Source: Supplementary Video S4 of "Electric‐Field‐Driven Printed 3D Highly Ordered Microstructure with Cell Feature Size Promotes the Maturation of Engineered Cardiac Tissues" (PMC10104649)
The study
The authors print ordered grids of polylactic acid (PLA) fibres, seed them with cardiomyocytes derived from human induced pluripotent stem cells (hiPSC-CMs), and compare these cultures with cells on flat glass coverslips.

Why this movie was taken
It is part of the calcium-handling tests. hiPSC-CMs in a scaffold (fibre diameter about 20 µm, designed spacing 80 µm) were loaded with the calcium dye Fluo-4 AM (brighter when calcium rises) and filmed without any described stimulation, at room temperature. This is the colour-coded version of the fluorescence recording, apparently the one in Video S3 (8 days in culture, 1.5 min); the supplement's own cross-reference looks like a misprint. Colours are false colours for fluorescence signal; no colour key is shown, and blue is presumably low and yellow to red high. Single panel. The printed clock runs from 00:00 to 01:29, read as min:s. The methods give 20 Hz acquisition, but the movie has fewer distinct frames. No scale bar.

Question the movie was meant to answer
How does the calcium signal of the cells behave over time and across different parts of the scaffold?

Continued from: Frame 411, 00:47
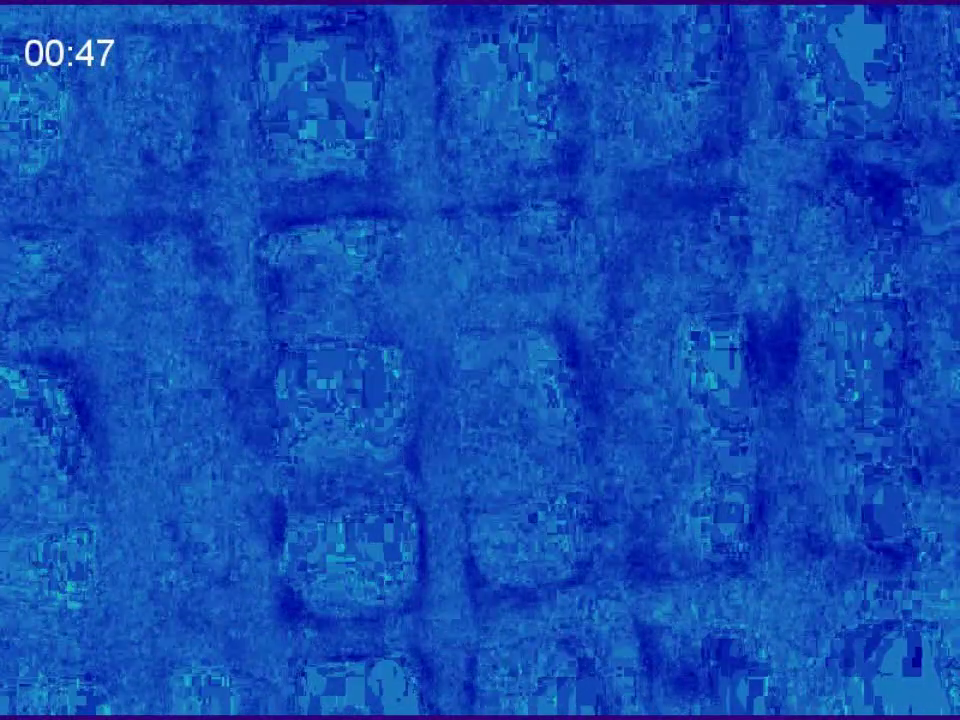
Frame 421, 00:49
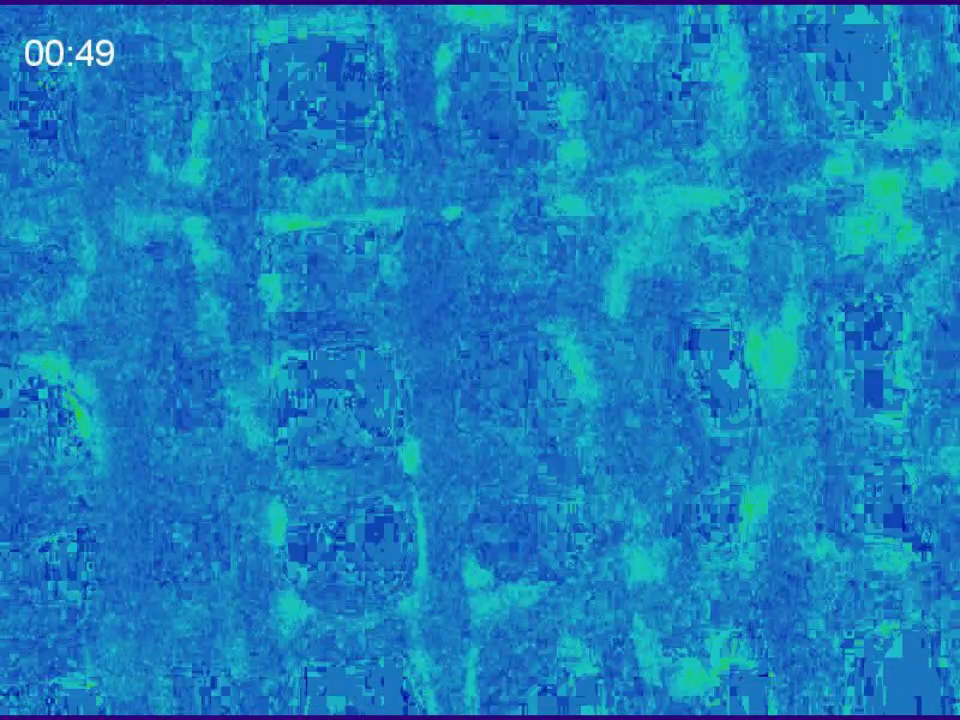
The cardiomyocytes fire another spontaneous beat in 00:48 and by 00:49 have cleared much of its calcium, though they are not yet at rest. Fluo-4 signal rises from rest across the grid, stays near its peak for nearly half a second, then falls steeply. Release and uptake probably almost balance at the peak before SERCA removal dominates. This beat follows the last by about 4.8 s, against about 4 s before, so the rhythm is still lengthening.

Activation is not perfectly even, but no side of the grid leads. Most responding cells reach half of their rise within about 50 ms of each other, on the right as on the left, so higher signal toward the right reflects larger relative rises there. A strip beside a central opening tends to lead by a few hundredths of a second, too little to establish an origin. The arm of the L-shaped stretch in the upper grid is still low early in the upstroke, catches up by the peak and stays above its neighbours at 00:49, which fits local delay with slower calcium handling.

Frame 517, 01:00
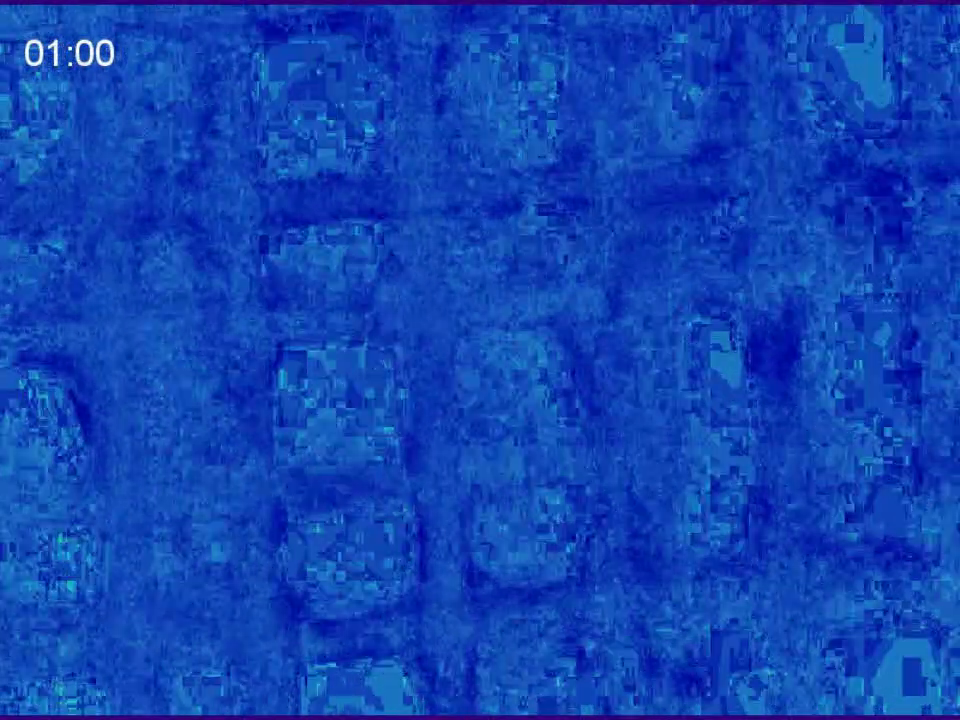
The cardiomyocytes finish clearing the last beat and then enter a long pause, with the whole network at rest through 01:00. Fluo-4 signal is already low at 00:50 and sinks a little further by about 00:52, deepest in the strongly responding cells beside the right-hand openings. It then drifts down only slowly.

At the earlier 4 to 5 s cycle, about two beats were due, but no transient appears at any moment from 00:50 to 01:00. Spontaneous firing has therefore slowed sharply or stopped for now.

No strand fires alone, which suggests the network depends on a shared pacemaking source, although a general loss of excitability could also silence it. In other work, hiPSC-CM beating slows on cooling and stops near 20 °C (PMC10098744), so a room-temperature culture may lie close to arrest; cooling, or dye and light load, remain guesses here. Resting signal falls about 0.5% per second rather than creeping up, which argues against overload. That fall continues without beats, as bleaching or dye loss would, but neither alone would abolish beats.

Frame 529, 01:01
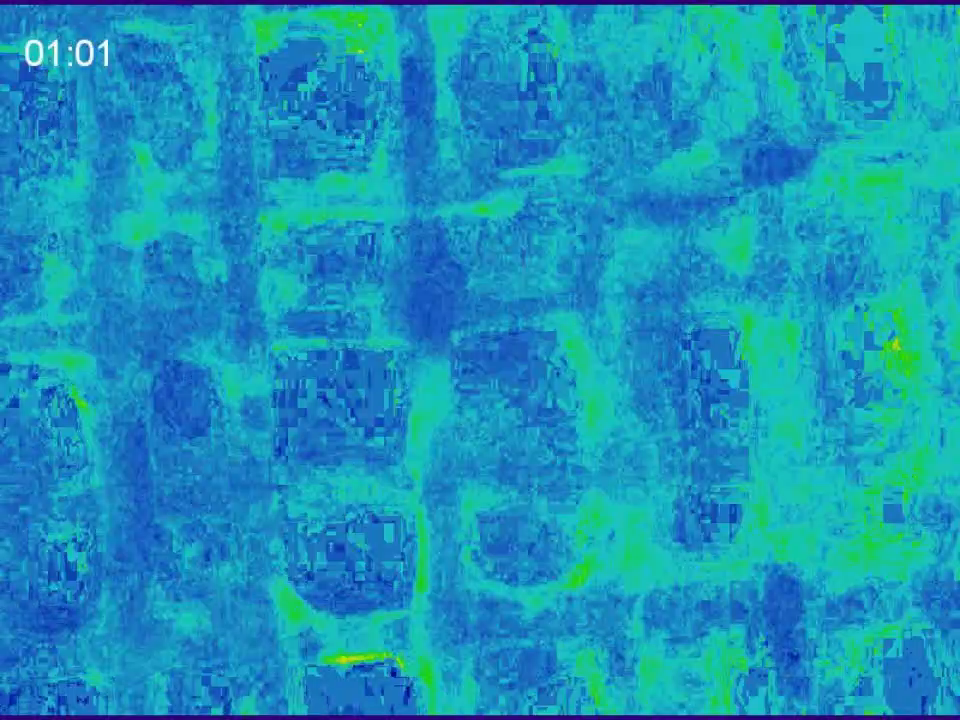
The cardiomyocytes break their long pause with a spontaneous beat, caught on its upstroke at 01:01. Fluo-4 signal stays flat and low until the last moment, then rises across the whole grid within about a quarter of a second, as expected when depolarisation triggers calcium entry and store release. About 13.6 s have passed since the beat at 00:48, with none between. The network therefore stayed excitable, so the general loss of excitability I raised at 01:00 looks unlikely; a pacemaking source that slowed or paused fits better.

The beat returns in its familiar pattern: signal is generally higher toward the right, the arm of the L-shaped stretch in the upper grid is still low, and the thin rim near the bottom reappears. The same pathways are probably in use, although uneven response or movement shapes this pattern too. No calcium creep precedes the beat, again favouring an abrupt electrical trigger over overload. This upstroke cannot show whether rest strengthened the transient.

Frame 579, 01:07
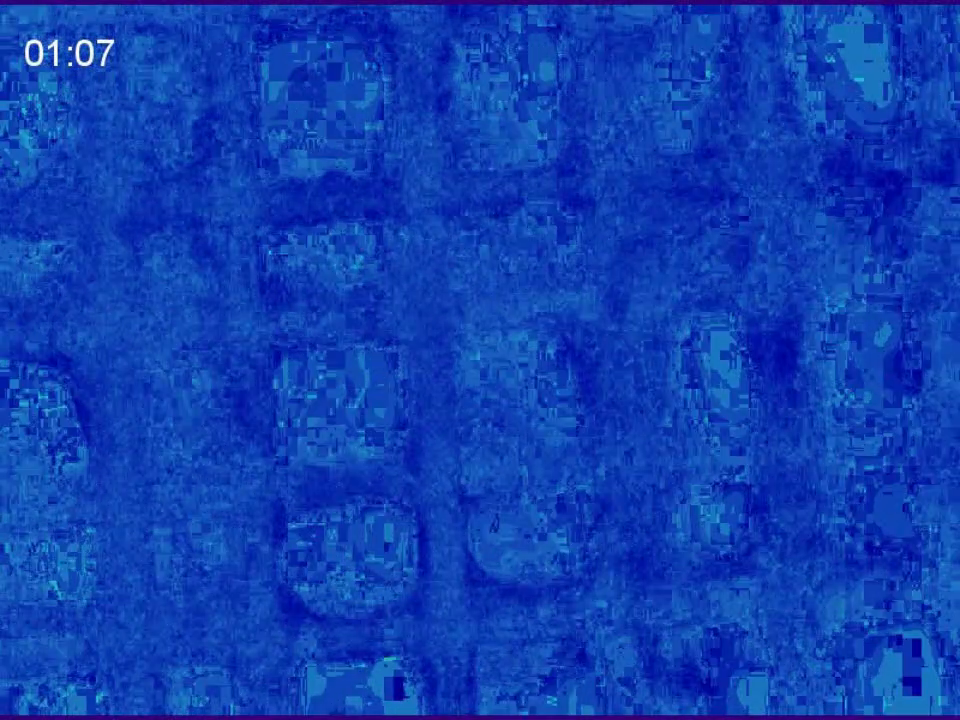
The cardiomyocytes complete the single beat that broke the pause, clear its calcium and fall quiet again through 01:07. Fluo-4 signal peaks near the start of 01:02, stays raised through that second, and has dropped almost evenly to a low level by 01:03. It then sinks slowly until about 01:05, deepest in the strongly responding cells beside the right-hand openings, and barely changes afterwards. Fast removal, probably mainly by SERCA, thus still works after a long rest. The peak rises by about 0.63 of the resting signal, much like the last beats before the pause, so the long rest did not visibly strengthen the transient.

No new beat appears for nearly 6 s, already longer than the 4 to 5 s cycle. The 01:01 beat therefore did not restore the earlier rhythm, and slow or intermittent pacemaking fits best.

The arm of the L-shaped stretch in the upper grid has caught up by 01:02 and remains faintly raised at 01:03, again as a delayed, slowly cleared transient would. The thin rim near the bottom fades during 01:02, which movement could also explain.

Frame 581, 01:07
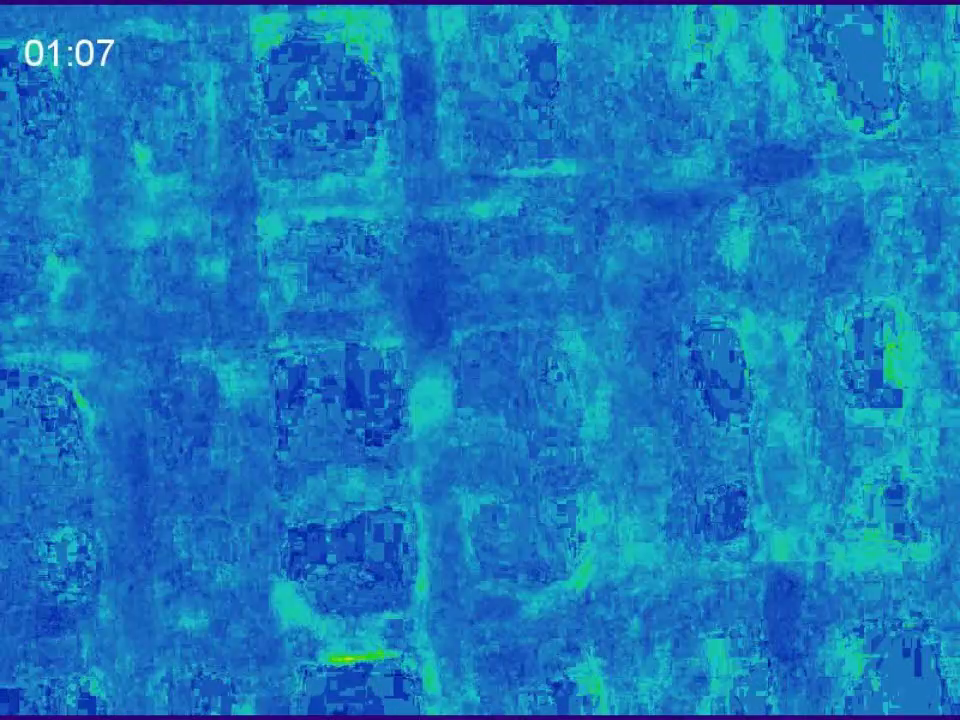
The cardiomyocytes fire again in 01:07, going from rest to a grid-wide calcium rise within the same clock second. Because the network was quiet just before, this is an upstroke, and its modest level reflects timing rather than a weak beat. It follows the 01:01 activation by about 6 s, longer than the earlier 4 to 5 s cycle but far shorter than the preceding pause, so pacemaking is irregular and still slow rather than failing.

The rise is again uneven. Cells along several opening edges lead, strongest beside a right-hand opening. The low places are of two kinds. The horizontal arm of the L-shaped stretch in the upper grid is late, typically by about 0.14 s. A central vertical fibre length and short lengths at upper right and lower right rise on time but only slightly, about 15 to 20% above rest; they are bright at rest in the uncoloured recording, so trapped dye, glowing PLA or weakly responding cells could explain them. Raised patches on both sides leave no resolvable front, and contraction shifts the recurrent thin rim near the bottom.

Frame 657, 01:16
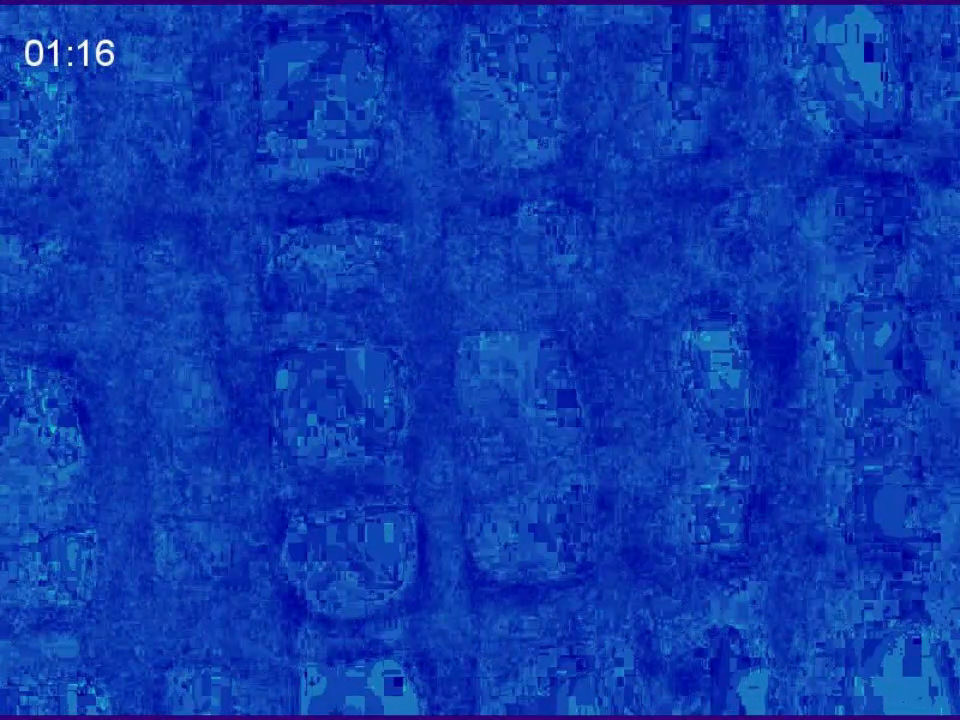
The cardiomyocytes carry the 01:07 beat to a grid-wide peak at about 01:08, clear its calcium and then rest, with no new beat through 01:16. Fluo-4 signal is already low by 01:09, nears its floor by 01:10 and barely changes after about 01:12. Quick removal, probably mainly by SERCA, is again followed by a slow tail. The pause has lasted about 9 s, longer than the 6 s before it, so pacemaking remains slow and irregular. No transient, grid-wide or local, interrupts the rest, and no calcium creep suggests overload.

The low segments behave differently. The L-shaped stretch in the upper grid, low in its horizontal arm on the upstroke, stands above its neighbours at 01:09, as a delayed and slowly cleared transient would. The vertical fibre length and those at upper and lower right show no late rise and stay near their resting level even at the peak, so they are weakly responding material, not late cells. A patch beside a right-hand opening also stays raised at 01:09, then sinks lowest, marking strong responders with slower clearance.

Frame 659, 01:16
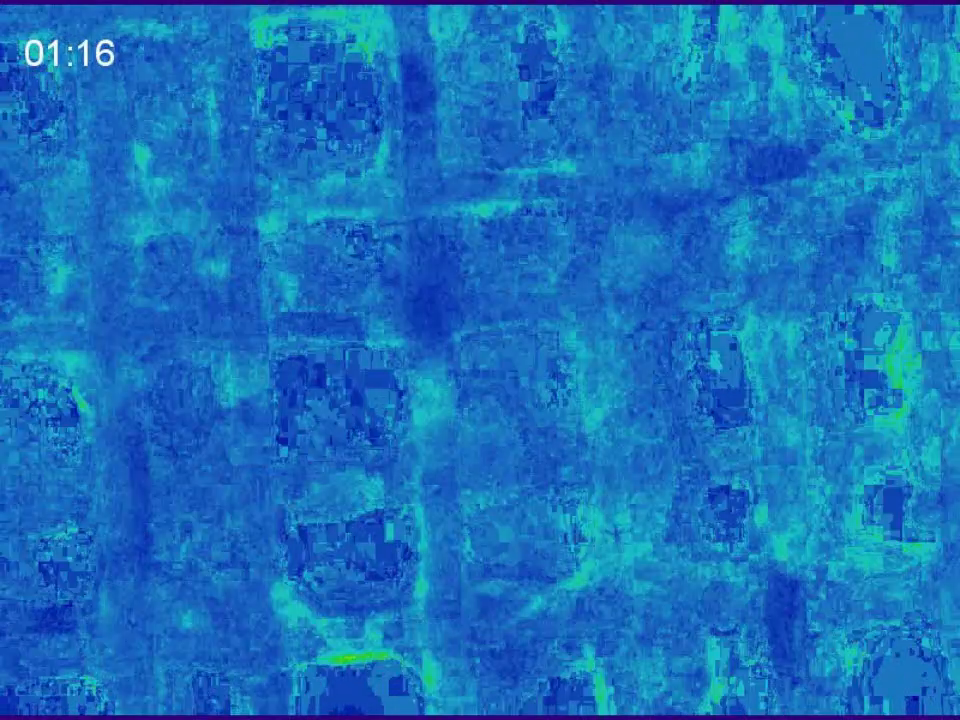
The cardiomyocytes end their pause with another spontaneous beat, caught on its upstroke late in 01:16. Fluo-4 signal rises from rest across the grid within one sample, with no gradual creep first, so an abrupt depolarisation probably opened L-type channels and triggered store release. This activation comes about 9 s after the one at 01:07. The last three intervals are roughly 13.6, 6 and 9 s, so the pacemaking source is irregular rather than steadily slowing or recovering.

Cells along opening edges lead again, while much of the openings' interior barely changes, as expected where cells are sparse. The central vertical fibre length and short lengths at upper right and lower right remain low, as they did on the 01:07 upstroke. They rise in time with the grid, only weakly, so they mark a fixed local lack of response, not a delay in coupling. The thin rim near the bottom is again among the strongest signals, with movement probably contributing. Distant areas rise together and no front is resolved.

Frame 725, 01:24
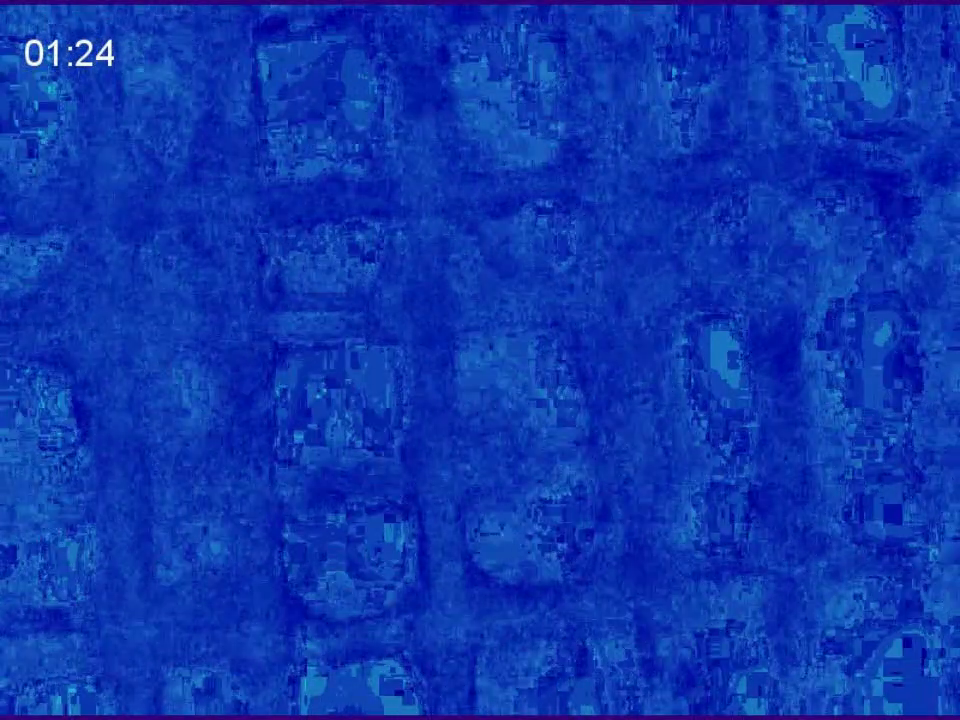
The cardiomyocytes carry the 01:16 beat to a grid-wide peak early in 01:17, clear its calcium and then rest, with no new beat through 01:24. Fluo-4 signal is down to patches late in 01:17, is low almost everywhere by 01:18, and barely changes after about 01:20. This again suggests quick removal, probably mainly by SERCA, then a short slow tail. No transient interrupts the rest, so the pause of about 8 s is real and fits the slow, irregular pacemaking, and no calcium creep suggests overload.

The low segments separate as they did after the 01:07 beat. The L-shaped stretch in the upper grid stands above its neighbours late in 01:17, as a delayed and slowly cleared transient would. The central vertical fibre length and those at upper and lower right stay low even at the peak, as weakly responding material would. The patch beside a right-hand opening stays raised, then sinks lowest, so this uneven recovery is reproducible, though movement may contribute.

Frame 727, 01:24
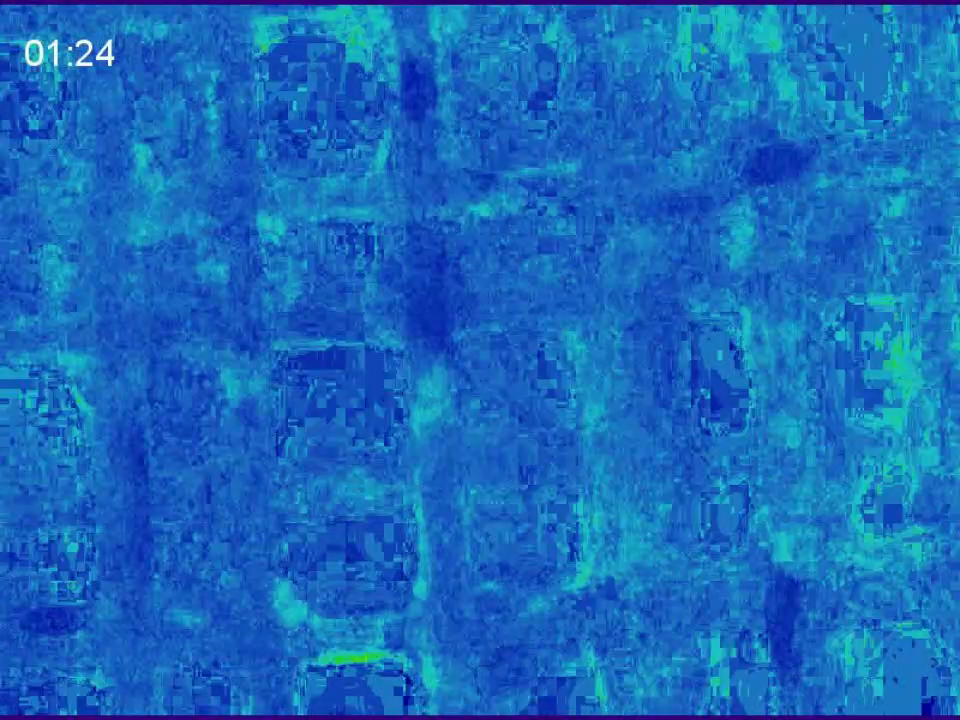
The cardiomyocytes end their pause with another spontaneous beat, caught on its upstroke within the same clock second as the resting frame. Fluo-4 signal rises across the grid, fitting an abrupt depolarisation that opens L-type channels and triggers store release. About 8 s have passed since the 01:16 activation, so intervals of roughly 13.6, 6, 9 and 8 s suggest a slow pacemaking source that is still irregular, though the last two are similar.

Cells bordering the openings lead again. A narrow strip beside a central opening goes from among the lowest at rest to among the highest; it tends to lead each beat by a few hundredths of a second, which could mean early activation or a faster local calcium rise. The vertical fibre length just above it stays near its resting level, as do lengths at upper right and lower right, so the local differences are reproducible. These lengths respond weakly rather than late, unlike the arm of the L-shaped stretch. Contraction probably adds to the thin bottom rim, which shifts as the beat begins.

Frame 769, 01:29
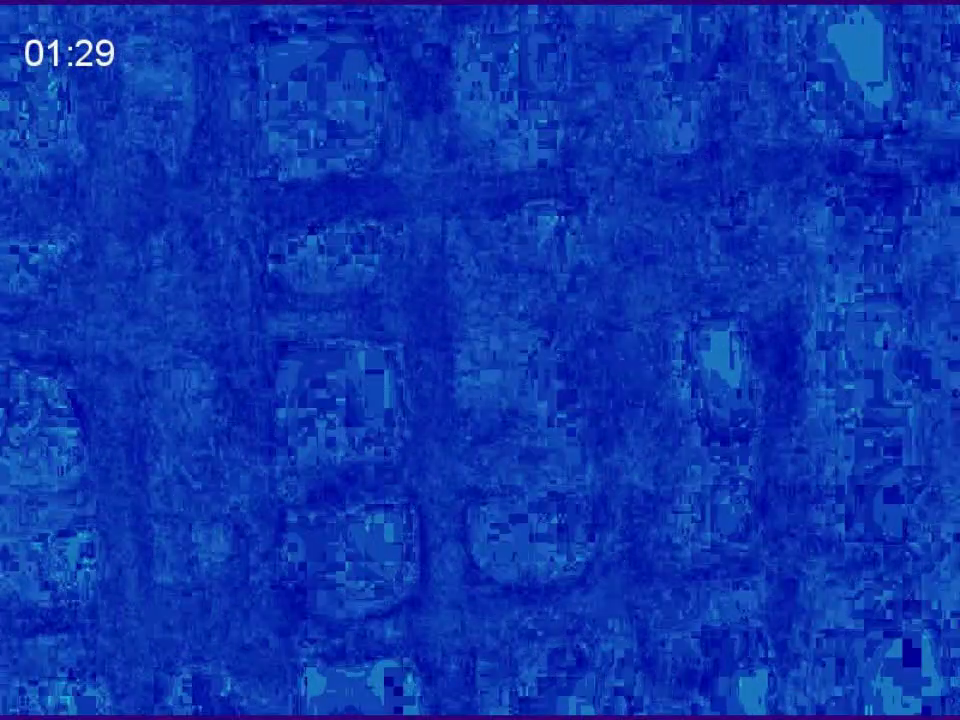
The cardiomyocytes complete the beat begun at 01:24, clear its calcium and rest until the recording ends. Fluo-4 signal is much higher at 01:25, strongest in cells bordering the openings and toward the right, so the modest level at 01:24 was an early upstroke. It is low almost everywhere by 01:26 and changes little after about 01:27, consistent with fast removal, probably mainly by SERCA, and a short tail. No new beat follows for about 5 s, which is compatible with the recent 6 to 9 s intervals.

The L-shaped stretch in the upper grid again stays faintly raised at 01:26, as a late, slowly cleared transient would. The central vertical fibre length and those at upper and lower right barely rise even at 01:25, which fits weakly responding material. Over the movie, the network fires together, probably through coupling, while its rhythm lengthens gradually and then becomes slow and irregular. Each beat still rises by about 0.55 to 0.64 of the resting signal, so the lower colours late on mostly reflect fading dye or background, not weaker beats.

